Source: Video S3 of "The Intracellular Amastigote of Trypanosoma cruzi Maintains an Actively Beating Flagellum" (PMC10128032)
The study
The authors use live imaging to examine the short flagellum of the amastigote, the stage of this parasite that replicates in the cytoplasm of mammalian host cells. The flagellum extends beyond the opening of the flagellar pocket, and its function is little studied.

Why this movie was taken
It is one of several movies of parasite strains from different genetic backgrounds, made for comparison with the main Tulahuén strain. It shows a CL Brener strain amastigote inside a normal human neonatal dermal fibroblast (the strain is taken from the caption; the neighbouring movies of the Y and Brazil strains have the same format, so the strain is not fully certain). Green is SMP1-1-GFP, a GFP fusion targeted to the flagellum. No host-cell marker is described for this movie. No drug treatment is mentioned. Single panel, 293 frames; the printed clock runs from 0.00 to 59.90 s, about 0.2 s per frame. Scale bar 2 µm.

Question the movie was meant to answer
In this strain, what do the GFP-labelled flagellum and the parasite body each do over one minute inside the host cell, and does either change shape or position?

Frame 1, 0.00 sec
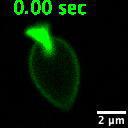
The amastigote is the dividing, cytoplasmic stage of *T. cruzi*, and here a single one lies inside a fibroblast whose own structures are unlabelled. Its flagellum grows from a basal body at the base of the flagellar pocket, a membrane invagination at the anterior end, and only a short distal part emerges. SMP1-1 belongs to a family of small acylated proteins that associate with the inner face of the flagellar membrane, so the GFP fusion reports the flagellum's membrane outline rather than its microtubules.

In trypomastigotes and epimastigotes, a long flagellum with dynein-driven axonemal bending propels the cell. The amastigote's stub is too short for effective swimming and has often been regarded as immotile, perhaps serving in sensing or host contact. One minute at about five frames per second can test whether it bends, and whether the body deforms or is displaced with it.

At the start, the flagellum runs from inside the anterior end and projects roughly 1–1.5 µm, broadening outside the pocket and angled to one side. A single frame cannot separate a fixed bend from a moment in a beat. A faint rim, probably minor fusion protein on the plasma membrane, outlines an ovoid body about 5 µm long with a tapered posterior.

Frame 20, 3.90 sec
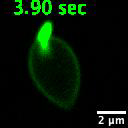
The amastigote's flagellum is moving, so its initial angle was a moment in a movement and not a fixed bend. It is fully bent at 0.21 sec, stands up by 0.62, flicks toward the same side at 1.23 and 1.64, then arches fully over the anterior of the body at 2.26 to 2.67 and again at 3.08 to 3.49. It is upright between those two bends and tilts slightly the other way by 3.90. Each of the last two bends lasts about 0.4 s or more, so bends can be held. At 2.67 sec the flagellum is curved along its length, which fits bending better than a rigid stub rocking in the pocket. Dynein-driven microtubule sliding in the axoneme is the probable cause: passive jostling by host cytoplasm would be expected to shift the body too, yet its outline stays in place. The inner end of the flagellum moves only about 0.2 µm, as expected if it is anchored by the basal body.

The wedge seen at the start recurs at 0.41, 1.23 and 1.64 sec whenever the flagellum is changing position, so it is probably two positions caught in one exposure. Some movement is therefore faster than these frames resolve, and I cannot give a frequency.

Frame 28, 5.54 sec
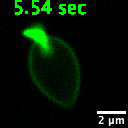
The flagellum moves intermittently: it holds a pose for most of a second, then bends abruptly. After staying extended to 4.10 sec, it is shorter and rounder by 4.51 sec, its visible length down from about 2.0 to 1.4 µm, and it changes little through 5.33 sec. By the next frame, about 0.2 s later, it is full length again and sharply hooked toward one side of the anterior end. Retraction and regrowth of the axoneme could not happen that fast. The flagellum stays sharp-edged with no sideways smear while its total signal dips and then recovers, so it was probably tilted out of the focal plane rather than beating rapidly. Its movement is therefore three-dimensional.

Pauses broken by a sudden bend suggest dynein activity that switches on episodically, although a beat nearly in step with the camera could also look still. The body keeps its shape and place, so this bend delivers no visible displacement. The outer part looks wide even while a pose is held, probably exaggerated by its saturated GFP signal.

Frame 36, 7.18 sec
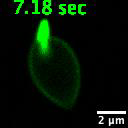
The amastigote's flagellum keeps bending toward the same side of the anterior end and straightening again. Hooked at 5.54 sec, it is more upright by 5.74, arched to that side again at 6.36 to 6.56, and erect by 6.97 to 7.18. Its tip travels about 1.6 µm between extremes, while its inner end shifts only about 0.2 µm in the opposite direction, as if it pivots near the pocket opening. Curvature outside the pocket still points to active axonemal bending, probably biased toward one side, rather than simple rocking. The body does not visibly yield or move.

At 5.74, 6.15 and 6.77 sec the flagellum is fan-shaped or forked, with a fainter second limb on the bending side. It probably occupied several positions during one exposure, so it moves faster than these frames resolve. This sideways smear is quite different from the compact, sharp-edged form held before 5.54 sec, which supports tilting in depth as the cause of that pause.

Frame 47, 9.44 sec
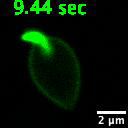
The amastigote's flagellum repeats the same one-sided bend and dwells upright between strokes. It stands nearly erect from 6.97 to 8.00 sec and again from 8.62 to 9.23. By 9.44 it is arched sideways over the anterior end, its tip about 1.8 µm from its position at 7.18. Once more the inner end shifts about 0.2 µm the opposite way, which supports a pivot near the pocket opening.

At 8.21 and 8.41 sec a faint limb on the bending side accompanies the bright upright one. The flagellum probably spent only a small part of each exposure bent, so either one very brief stroke straddled both or two followed each other. The bias suggests that dyneins on one side of the axoneme are activated in bursts, though a beat missed between frames could mimic the dwells.

The bent flagellum at 9.44 is sharp-edged yet still broad, so blur does not explain all of its width. Even this large bend leaves the body's shape and place essentially unchanged.

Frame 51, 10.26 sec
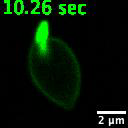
The amastigote's flagellum can hold a full bend for as long as an upright pose. It stays arched over the anterior end, sharp-edged and almost unchanged, from 9.44 to 9.85 sec, then straightens within about 0.4 s to stand erect at 10.26, its tip having travelled nearly 2 µm. At 10.05 the tip is forked, with a fainter limb left at the old position, so the flagellum probably left the bend partway through that exposure. Since movement does show up within a single exposure, the crisp, repeated pose is more likely a real pause than a beat in step with the camera.

A held bend suggests that the axonemal microtubules stay slid against each other, perhaps by sustained dynein activity, until elastic recoil or opposing dyneins straighten them. These frames cannot tell which. The inner end again shifts about 0.2 µm opposite to the tip, and the body neither deforms nor moves visibly.

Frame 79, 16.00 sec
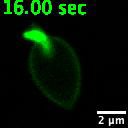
The amastigote's flagellum is still working in the same one-sided pattern, now with a longer rest between full bends. It bends over the anterior end at 11.28 sec and is leaving that bend at 11.49. From 11.69 to 15.59 it makes no full bend at any frame, only small excursions toward the usual side, such as the faint or fanned tips at 13.54 and 14.56. At 15.80 the signal splits between upright and bent limbs, and at 16.00 it is fully bent again, its tip about 1.6 µm from its position at 10.26. The rest is thus about four seconds, yet the flagellum is never quite still.

Trypanosome flagella typically carry waves several micrometres long, so this stub probably fits only part of one, which would explain why it flexes like a hinge. After 16 seconds the body has kept its shape and its place to within 0.1 µm, turning only a few degrees. At this scale viscosity dominates, and a stroke that simply retraces its path gives little net thrust. The movement therefore seems more suited to stirring or probing the surrounding cytoplasm than to swimming, though nothing here tests that role.

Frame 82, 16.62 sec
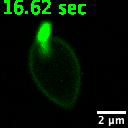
The amastigote's flagellum straightens from a full bend in about 0.2 s, then flickers near upright instead of resting there. Its tip travels about 1.6 µm between 16.00 and 16.21 sec, so it averages at least 8 µm/s. By 16.41 the blurred tip has moved roughly 0.4 µm back toward the bending side, and by 16.62 it is sharp again and leans slightly the other way. This could be a small, incomplete bend, or a full stroke caught only in part. It resembles the small excursions seen during the preceding rest.

The lean past upright bears on how the flagellum straightens. Inertia is negligible at this scale, so elastic recoil alone should not carry it beyond its resting shape. If that shape is straight, opposing dyneins probably push it over, but a naturally tilted rest would look the same. The inner end again counter-shifts, by a little under 0.2 µm, and the body stays in place.

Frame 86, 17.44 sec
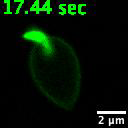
The amastigote's flagellum stays near upright with only small tilts for about 0.6 s, then bends fully again. It leans slightly away from the bending side at 16.62 sec, comes back to vertical by 16.82 to 17.03, and is arched over the anterior end at 17.44. Nearly all the tip's travel, about 1.5 µm, falls in the last 0.2 s. Bending is therefore as abrupt as straightening, at least at this frame rate, which fits a rapid burst of dynein sliding rather than slow drift.

At 17.23 sec the inner segment has already tilted while the outer part still leans the other way, kinked near the pocket opening, and the squared tip suggests small movements within that exposure. The bend may thus begin near the base before the tip follows, but one blurred frame cannot establish the direction in which it spreads. The inner end again counter-shifts about 0.2 µm, and the body keeps its shape and place.

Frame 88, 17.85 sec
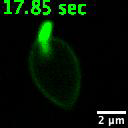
The amastigote's flagellum straightens again, its tip travelling about 2 µm from the full bend at 17.44 sec to a slight lean the other way at 17.85. At 17.64 it shows two faint limbs, one near each extreme, with signal spread between them. It therefore swept the range within one exposure, at least once, so several fast strokes could hide there. Only the part near the pocket opening stays bright, probably because both positions share it, which places the hinge there.

By 17.64 the inner segment already lies close to its upright position while the outer part still divides its time. That is compatible with straightening that starts at the base, but the blurred exposure cannot prove the order.

The lean beyond vertical resembles the one at 16.62 sec, which returned to vertical within about 0.2 s. Its recurrence favours active opposing bending, though a tilted resting shape remains possible. The body again shows no clear displacement or deformation.

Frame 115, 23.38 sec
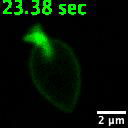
The amastigote's flagellum goes more than five seconds without a full bend, only varying its upright posture, and then strokes again. It tilts toward the bending side at 18.67 sec, leans further away at 18.87 to 19.28, tilts back toward the bending side at 19.69 to 19.90, and leans slightly away for most of the time from 20.10 to 22.57. These small swings weaken my earlier alternative of a single, naturally tilted resting shape and favour small bends in both directions, while full bends still go to one side only.

Nearly upright at 22.98 to 23.18 sec, the flagellum is caught at 23.38 with two faint outer limbs, one fully bent and one about halfway, their tips about 1.4 µm apart, while the inner segment has a single, tilted course. It had thus begun a stroke within the preceding 0.2 s, and it flexes along its length, with the base already tilted while the outer part moved. The body keeps its shape but has eased about 0.15 µm rearward. Because this happens during a rest from full bends, slow drift is a likelier cause than thrust.

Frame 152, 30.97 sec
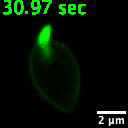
The amastigote's flagellum completes a full bend and then enters a calmer, upright phase in which it probably tilts through the depth of the cell. It is sharply arched over the anterior end at 23.59 sec and almost back upright at 23.80, so the stroke took about half a second. Smaller fans toward the usual side follow at 24.62 to 24.82 and 26.26 sec, and faint limbs on that side at 30.57 and 30.77 mark another brief stroke. Otherwise it stands upright or leans away.

For about three seconds, from 27.08 to 30.16 sec, the flagellum looks shorter and rounder, its visible length about 1.2 µm instead of 1.6, and its inner segment becomes faint and diffuse. Length and some signal return by 30.97. The body's outline stays comparable and the compact form is sharp-edged, so the flagellum probably tilted out of plane through a small three-dimensional bend, as it seemed to do before 5.54 sec. The body creeps only about 0.1 µm further rearward.

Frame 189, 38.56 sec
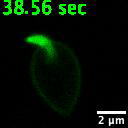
The amastigote's flagellum leaves its calmer phase with the longest held bend so far. It stays near upright, with small tilts and one slight fan at 33.23 sec, through 35.90. By 36.10 it is arched over the anterior end and it keeps that pose, almost unchanged, through 37.13, about one second. At 37.33 the signal splits between the bent limb and a fainter one leaning the other way, so the flagellum left the bend and crossed nearly its whole range within that exposure. It leans away at 37.54 to 37.75, then bends again and holds from 38.16 to 38.56.

Holding a pose for a second suggests that sliding between axonemal microtubules is sustained, not just pulsed. No clear full bend had occurred since 23.59 sec, so the flagellum may pass between quiet and active periods, but strokes this sparse and irregular could also be spaced so unevenly by chance.

The inner end again counter-shifts about 0.2 µm. The body moves only about 0.1 µm rearward but turns about 5 degrees, mostly as bending resumes. A reaction to the bends is possible, yet movement of the surrounding cytoplasm would look the same.

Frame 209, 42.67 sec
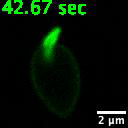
The amastigote's flagellum works through several bends of different size and speed, so it does not simply switch between bent and upright. It flicks from the full bend to a blurred upright pose at 38.98 sec, bends partway and holds there from 39.18 to 39.59, then crosses to lean away by 40.00. It stays on that side until 41.44, bends fully at 41.64, and this time straightens in steps over about a second: part-bent at 41.85, tilted at 42.05 to 42.26, upright at 42.46, and leaning strongly away at 42.67. Its tip is then about 2.3 µm from its place at 38.56, the widest separation noted so far.

Held part-bends and this slow return suggest that the amount of dynein sliding can be graded, whereas earlier bends straightened in about 0.2 s. At 42.05 the outer part is fanned toward the bending side while the inner segment keeps one tilted course, again showing flexing beyond the base. The shorter form at 40.00 recalls the earlier out-of-plane tilt.

The body creeps about 0.15 µm rearward without changing shape.

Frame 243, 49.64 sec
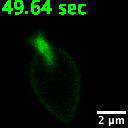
The amastigote's flagellum spends most of this interval leaning away, interrupted by a large bend near the start and another near the end. At 43.28 sec its signal splits between two limbs, by 43.49 it is bent to the usual side, and at 43.69 it is short and round, as if it passed through an out-of-plane tilt on its way back to leaning away by 43.90. Small fanned or blurred tips at 44.72, 46.15 and 48.62 to 48.82 mark lesser strokes. At 49.44 it divides between a bent limb and an upright one, and at 49.64 it is part-bent and blurred, so the movement was unfinished.

The leaning-away pose is itself curved, with a kink near the pocket opening, whereas at 49.64 inner and outer parts lie nearly in line. If the axoneme relaxes to a straight shape, opposing dyneins or the pocket must hold that kink; a naturally curved rest remains possible.

The whole body has moved about 0.3 µm rearward, faster than before, and the flagellar base follows. This occurs while full bends are few, so slow drift or host movement is likelier than thrust.

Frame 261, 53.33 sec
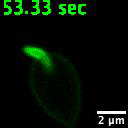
The amastigote's flagellum bends fully three times in under four seconds, while the whole parasite shifts rearward. It leans away at 50.26 to 50.46 sec, bends at 50.67, splits between both sides at 50.87, returns to near upright through 51.69, is bent and blurred at 52.10, stands or leans away by 52.92, and is split again at 53.13 before arching sharply at 53.33. Smaller fans at 50.05, 51.90 and 52.72 show further strokes or parts of strokes. This is busier than the preceding seconds and resembles the opening of the movie, which fits an irregular beat whose rate varies; nothing here shows what sets that rate.

The anterior rim, flagellar base and flanks all move about 0.3 µm the same way since 49.64, and the body turns about 4 degrees without clear deformation. The shift is somewhat faster than over the preceding seconds. Asymmetric strokes pushing on crowded host cytoplasm could contribute, but comparable bending in the first ten seconds moved the body less than 0.1 µm. Fibroblast movement or stage drift, which no host marker reports, is therefore likelier.

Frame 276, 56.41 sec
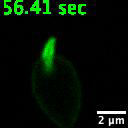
The amastigote's flagellum continues to beat, and its largest bend deepens after it forms. Between 53.33 and 53.74 sec the outer part folds further over the anterior end, its tip moving about 0.3 µm and its curvature spreading along its length. If no stroke was missed, dynein sliding continued to increase through the bend, unlike the nearly fixed pose held from 9.44 to 9.85.

The flagellum is blurred at 53.95, leans away by 54.16, is nearly upright at 54.97, splits between upright and bent limbs at 55.18, bends fully at 55.38 and is upright again at 55.59. This bend therefore came and went within about 0.6 s. The squared tip at 55.79 shows it was still moving, and by 56.41 it leans away once more.

The body moves about 0.2 µm further rearward, not much slower than before, and turns back by about 4 degrees. Its size and outline otherwise hold, so one flank moving inward fits turning rather than contraction. The posterior tip now lies at the edge of the image, so its own position can no longer be followed.

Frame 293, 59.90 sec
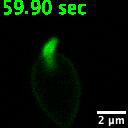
The amastigote's flagellum ends the minute still active, favouring the pose away from its bending side but interrupting it with brief strokes. It leans away at 57.03 sec, fans toward the usual side at 57.23, divides between a bent and an upright limb at 57.44, and leans away again at 57.64, a faint trace still on the bending side. It is shorter and rounder at 58.26, perhaps tilted in depth, and nearly upright at 58.67. At 59.28 it splits into two limbs with tips about 1.6 µm apart above one shared base, then leans away through 59.90, clearly curved.

The body keeps its ovoid shape. Its anterior rim edges forward about 0.1 µm and it does not clearly turn, so the rearward shift has stopped although occasional bending continues, which further weakens the case for thrust. Over the minute, the flagellum bends intermittently, probably through dynein activity. The body does not deform with the strokes, but it ends a little over 1 µm rearward of its starting place, having also turned slowly back and forth by a few degrees. What the movement does for the parasite remains untested here.

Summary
The amastigote's short flagellum is anchored inside the flagellar pocket and bends actively outside it, probably through dynein-driven microtubule sliding. SMP1-1-GFP outlines its membrane and, faintly, the parasite body. Full bends always fold over the same side of the anterior end (0.21, 9.44, 53.33 sec). Between them, the flagellum stands upright or leans the other way (17.85, 42.67). It can cross this range in about 0.2 s (16.00–16.21), straighten in steps over about a second (41.64–42.67), or hold a bend for 0.4 to 1 s (9.44–9.85, 36.10–37.13). At times it shortens and rounds up, probably by tilting out of plane (4.51–5.33, 27.08–30.16). About twenty strokes reach the bending side, less than a second to more than ten seconds apart. Even the longest gap between clear full bends, 23.80 to 36.10, contains small excursions.

The body keeps its ovoid shape and is not measurably displaced in step with individual strokes (about 0.03 µm at most). Over the minute it ends about 1.2 µm rearward and rocks slowly through roughly 10 degrees. Less than 0.1 µm of the shift had occurred by 17.85 sec, somewhat under half by 42.67, and most of the rest came between 42.67 and 56.41.

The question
The movie answers clearly for the flagellum and partly for the body. The flagellum repeatedly changes shape and position: compare the bends at 0.21 and 9.44 sec with the poses at 17.85, 42.67 and 59.90. Limbs split within one exposure (17.64, 37.33) show that some movement is too fast to resolve, so no beat frequency can be given. The irregular timing agrees with the low-frequency, aperiodic beating described for this stage [PMC10286712].

The body does not visibly deform, but it shifts and turns slowly. The first ten seconds were rich in full bends and moved it hardly at all, while it moved about 0.3 µm from 42.67 to 49.64, when full bends were few. Thrust is therefore an unlikely main cause, but without a host marker fibroblast movement and stage drift cannot be separated. One parasite of somewhat uncertain strain cannot represent CL Brener.

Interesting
1. Full bends go to one side only, and one was held for a second. The axoneme may have a fixed bending polarity, as shown for the asymmetric beat of *Leishmania*, where paralysed mutants keep a static bend of the same polarity [PMC7595685]. I am confident of the one-sidedness in this plane, but not of its cause. Imaging in depth, with a marker for one side of the axoneme, would test it.

2. The spacing of strokes is very uneven, but about twenty strokes cannot distinguish calm and active states from chance. If such states exist, calcium or cAMP might switch them; cAMP changes the beat form in reactivated *Leishmania* flagella [PMC5110981]. I have low confidence. Longer, faster imaging with a calcium or cAMP reporter would test it.

3. The flagellum's inner end shifts about 0.2 µm opposite to the tip in many bends. The pocket opening may act as a pivot, with bending forces reaching the basal body and the attached kinetoplast. I am fairly sure of the shift, but less sure that the basal body moves, because the marker labels membrane. Tagging basal body and kinetoplast would show it.

4. The distal flagellum stays clearly brighter than the inner segment after bleaching has removed saturation (56.41), but only slightly wider, about 0.7 against 0.6 µm. SMP1-1 may be enriched there. I have low confidence, since the inner segment may be out of focus. Electron tomography and a second membrane marker would distinguish these.

